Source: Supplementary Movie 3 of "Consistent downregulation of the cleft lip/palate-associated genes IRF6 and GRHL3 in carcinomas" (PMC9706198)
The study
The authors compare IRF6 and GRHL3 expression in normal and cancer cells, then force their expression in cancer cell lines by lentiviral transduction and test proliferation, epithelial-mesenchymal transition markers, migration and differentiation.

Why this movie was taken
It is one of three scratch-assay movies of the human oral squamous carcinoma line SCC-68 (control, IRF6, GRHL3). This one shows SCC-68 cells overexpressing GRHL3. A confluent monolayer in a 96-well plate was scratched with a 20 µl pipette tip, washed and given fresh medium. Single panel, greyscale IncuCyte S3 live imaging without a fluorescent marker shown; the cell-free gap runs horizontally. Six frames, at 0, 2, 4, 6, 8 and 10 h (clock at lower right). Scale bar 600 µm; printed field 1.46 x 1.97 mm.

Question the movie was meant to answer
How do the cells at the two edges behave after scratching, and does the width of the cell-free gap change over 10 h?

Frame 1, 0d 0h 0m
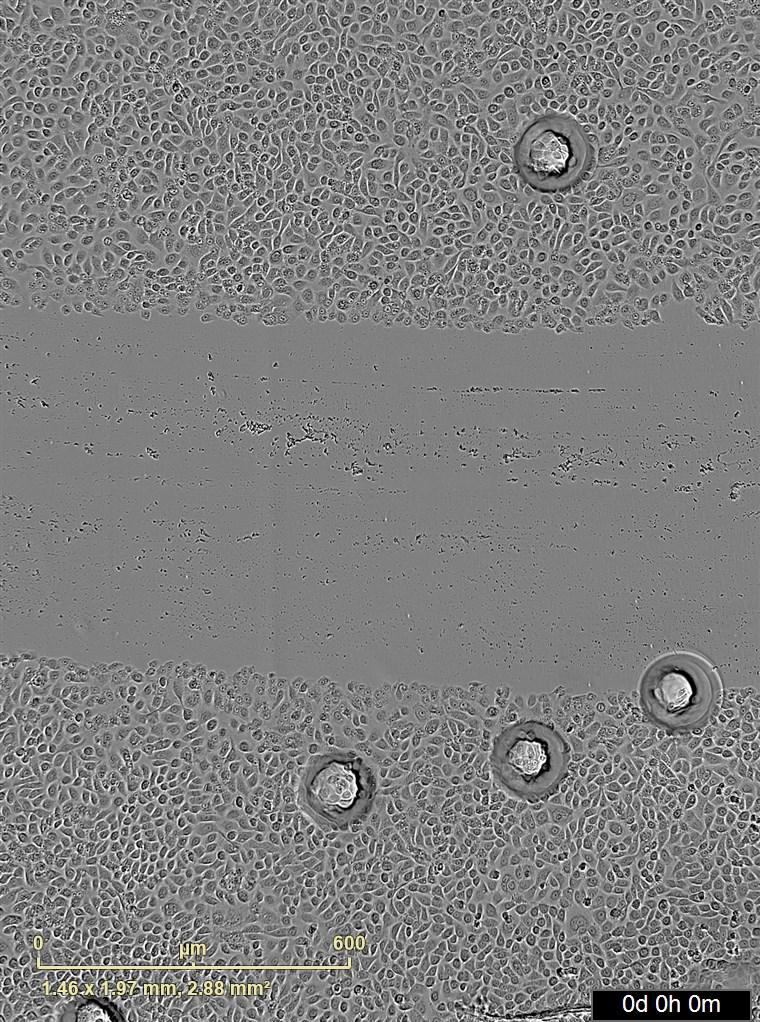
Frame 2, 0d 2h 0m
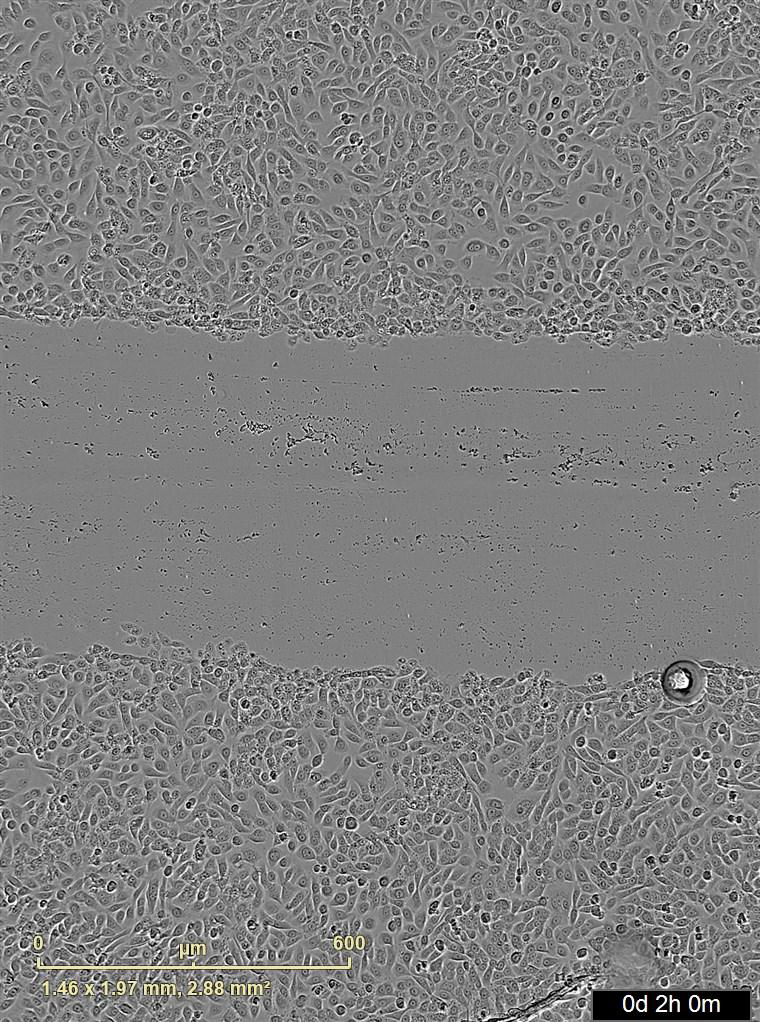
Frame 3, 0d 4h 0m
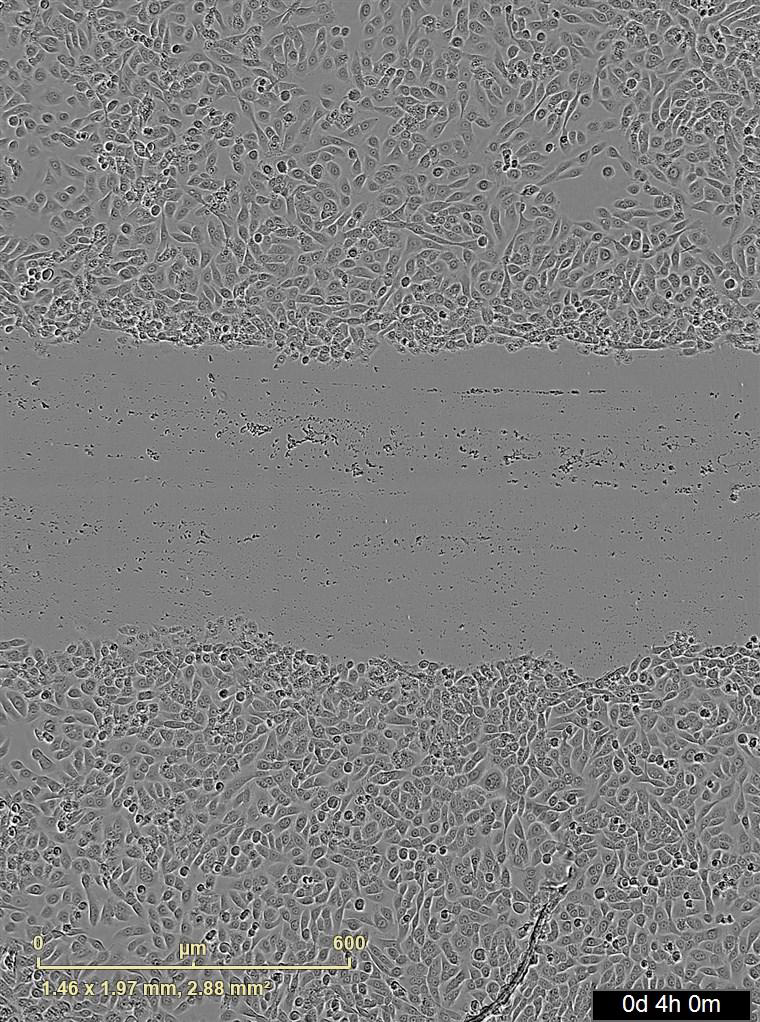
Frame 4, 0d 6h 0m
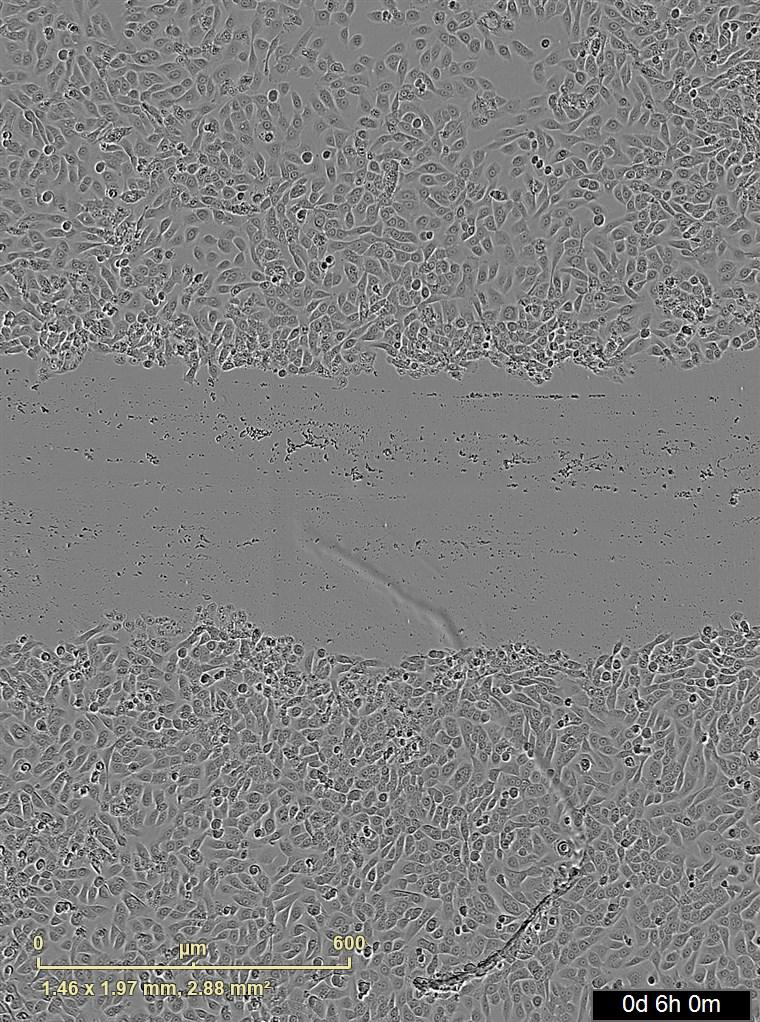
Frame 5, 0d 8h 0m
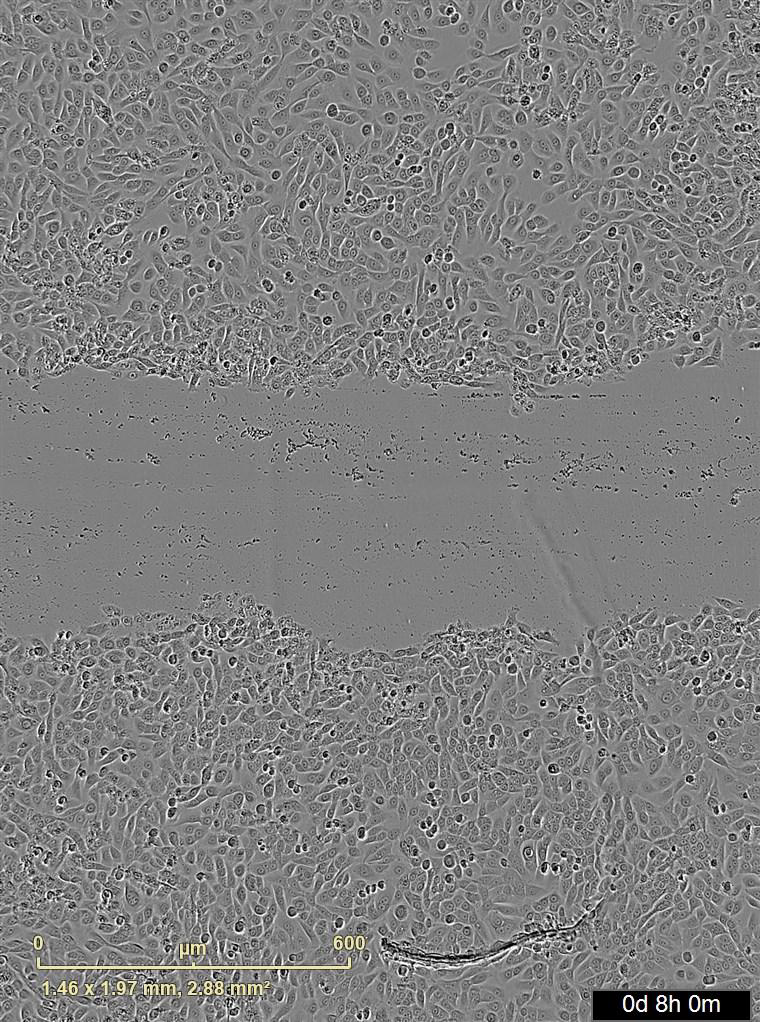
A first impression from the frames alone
GRHL3 fronts advance at a near-constant pace and lack the later speed-up measured in the control well. Frames: the mean gap falls from about 680 to 625, 570, 515, 465 and 410 µm, losing roughly 50-60 µm in every 2 h interval. My earlier measurements of the companion control gave a similar first interval (65-70 µm), then about 95 and 120-160 µm per 2 h. The wells therefore diverge after the initial response, not from the start. Inference: GRHL3 cells may complete early edge re-spreading but fail to build a polarised, force-transmitting front. Stronger junctions or weaker traction would also fit. Endpoint closure alone would hide this timing. One well per line cannot exclude well-to-well variation, such as a difference in starting density.

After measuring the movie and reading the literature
Steady wound closure, but well identity is disputed
In this one movie the wound edges creep in at a nearly constant pace while the one control movie speeds up after two hours, but the paper's replicate graph shows the slow lines already at about half the control's closure at two hours, and the paper's figure prints this same well as IRF6 rather than GRHL3.

A sheet of oral carcinoma cells was scratched and two edges move into the gap. The claim was that cells labelled GRHL3 start like controls and then fail to speed up.

Against that claim first: tests of its mechanism (motion deep in the sheet, force, junctions) cannot be run on six frames two hours apart, and the paper's replicate means contradict its starting point. In Figure 3F, control closure at two hours is about 15% and GRHL3 about 7%; the ratio stays between 2.0 and 2.3 at 5 of 5 time points (read from the bars), with significance stated from two hours.

In the single wells filmed, the description is broadly right. With debris masked and drift removed, the main well loses 61, 48, 53, 49 and 70 µm per two hours; the control loses 78, then 143, 130, 143 and 127 µm. The control steps up once and then holds; the first reader's second control interval (about 95 µm) is too low. The main well is only roughly constant, its last interval being fastest. Starting density does not explain the difference: texture-blob counts agree within about 5% in 3 of 3 wells. The floating fibre does not either, since the upper front without it is as slow. Scratch damage and debris differ and are not excluded.

A near-constant pace is seen in 2 of 3 wells, including the one labelled IRF6 (78, 81, 89, 93, 88 µm), so it is not peculiar to GRHL3. The best reading is that the overexpressing lines are slower throughout, by a roughly proportional factor, and that this well's early interval is well-level variation (inference). A weak difference in acceleration remains possible: replicate control increments peak at 1.65 times the first, GRHL3 at 1.35, IRF6 at 1.64.

The well's identity is also in doubt. Air bubbles at 0 h act as a fingerprint. With shift only, Movie 3 fits the panel printed IRF6 to 3.7 px and the GRHL3 panel to 226 px; Movie 2 fits GRHL3 to 6.5 px and IRF6 to 223 px. The 10 h contours agree by eye. So 2 of 2 overexpressing movies carry the opposite label to the figure. Which is wrong, and whether the bars are affected, is untested. That both genes delay closure stands.

Nearest outside work: GRHL3 slows bladder carcinoma gap closure, and ten other lines close linearly from about five to twelve hours, so a steady pace is ordinary.

Verdict: a true measurement of single wells, largely contained in the paper's plotted time course; the two-phase mechanism is unsupported. Replicate wells with confirmed identity would settle the rest.

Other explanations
1. Two-phase defect: normal early re-spreading, then failure to build a polarised front (first reader). For: in these wells 61 vs 78 µm at first, then about 50 vs about 140, at matched starting density. Against: twofold difference in replicate means already at 2 h; Video_2 is also near-constant; label conflict; no force, junction or velocity data. About 10%.
2. Starting density. Tested: blob density within about 5% across 3 of 3 wells. Not supported as the cause.
3. Scratch damage or debris. Flaps on the control's upper edge; more residual debris in the main and Video_2 gaps (275 and 231 vs 65 objects per mm2 at the finest scale). Not excluded; one well per line. About 10%.
4. Measurement artefact of the control's early edge. Mis-assigned debris lowers its first interval to about 39 µm; corrected 71-78, hand check about 35 µm for the upper edge. The step-up remains. About 3%.
5. Floating fibre holding back the front. It crosses only the lower edge, while the upper front is equally slow (27, 26, 26, 20, 30 µm per 2 h). Not supported.
6. Sampling every 2 h cannot separate a short lag plus jump from gradual acceleration.

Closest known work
Nearest: PMC9706198 (source, opened): same assay and time points, delay from 2 h. Left over: only the wells' rate shape and the label swap.
PMC8000182 (opened): GRHL3 overexpression in T24 bladder carcinoma slows gap closure, significant at 6, 9, 12 h. Same direction; different line, insert gaps; no rate-shape analysis in the passages read.
PMC7991799 (opened): 10-min sampling of 10 lines; linear closure from about the 5th to 12th hour, heterogeneous early hours, some lines constant from the first hour. Makes a constant pace ordinary; no GRHL3. Its non-constant lines decelerate, unlike this control.
PMC4109844 (opened): backward waves of acceleration and directionality from the wound edge; no GRHL3.
PMC8492311 (opened): GRHL3 promotes keratinocyte wound-front migration via FSCN1/E-cadherin, opposite sign in normal cells.
PMC8514984 (opened): IRF6 loss slows keratinocyte scratch closure; same laboratory, opposite perturbation.
PMC5990758 (abstract listing only): front density sets wave frequency; a lead only.

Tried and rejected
Local-variance thresholds and outside-in edge search were pulled into the gap by scratch debris; the unmasked changepoint fit had the same fault; a check returned nothing. The first debris mask put the control's upper edge too low at 0 and 2 h; corrected in a check, checked by eye in a check. Automated bubble detection was unusable; bubble positions were read from the sheets and fitted. Density difference as cause: tested, not found. Search for a correction notice: none found.

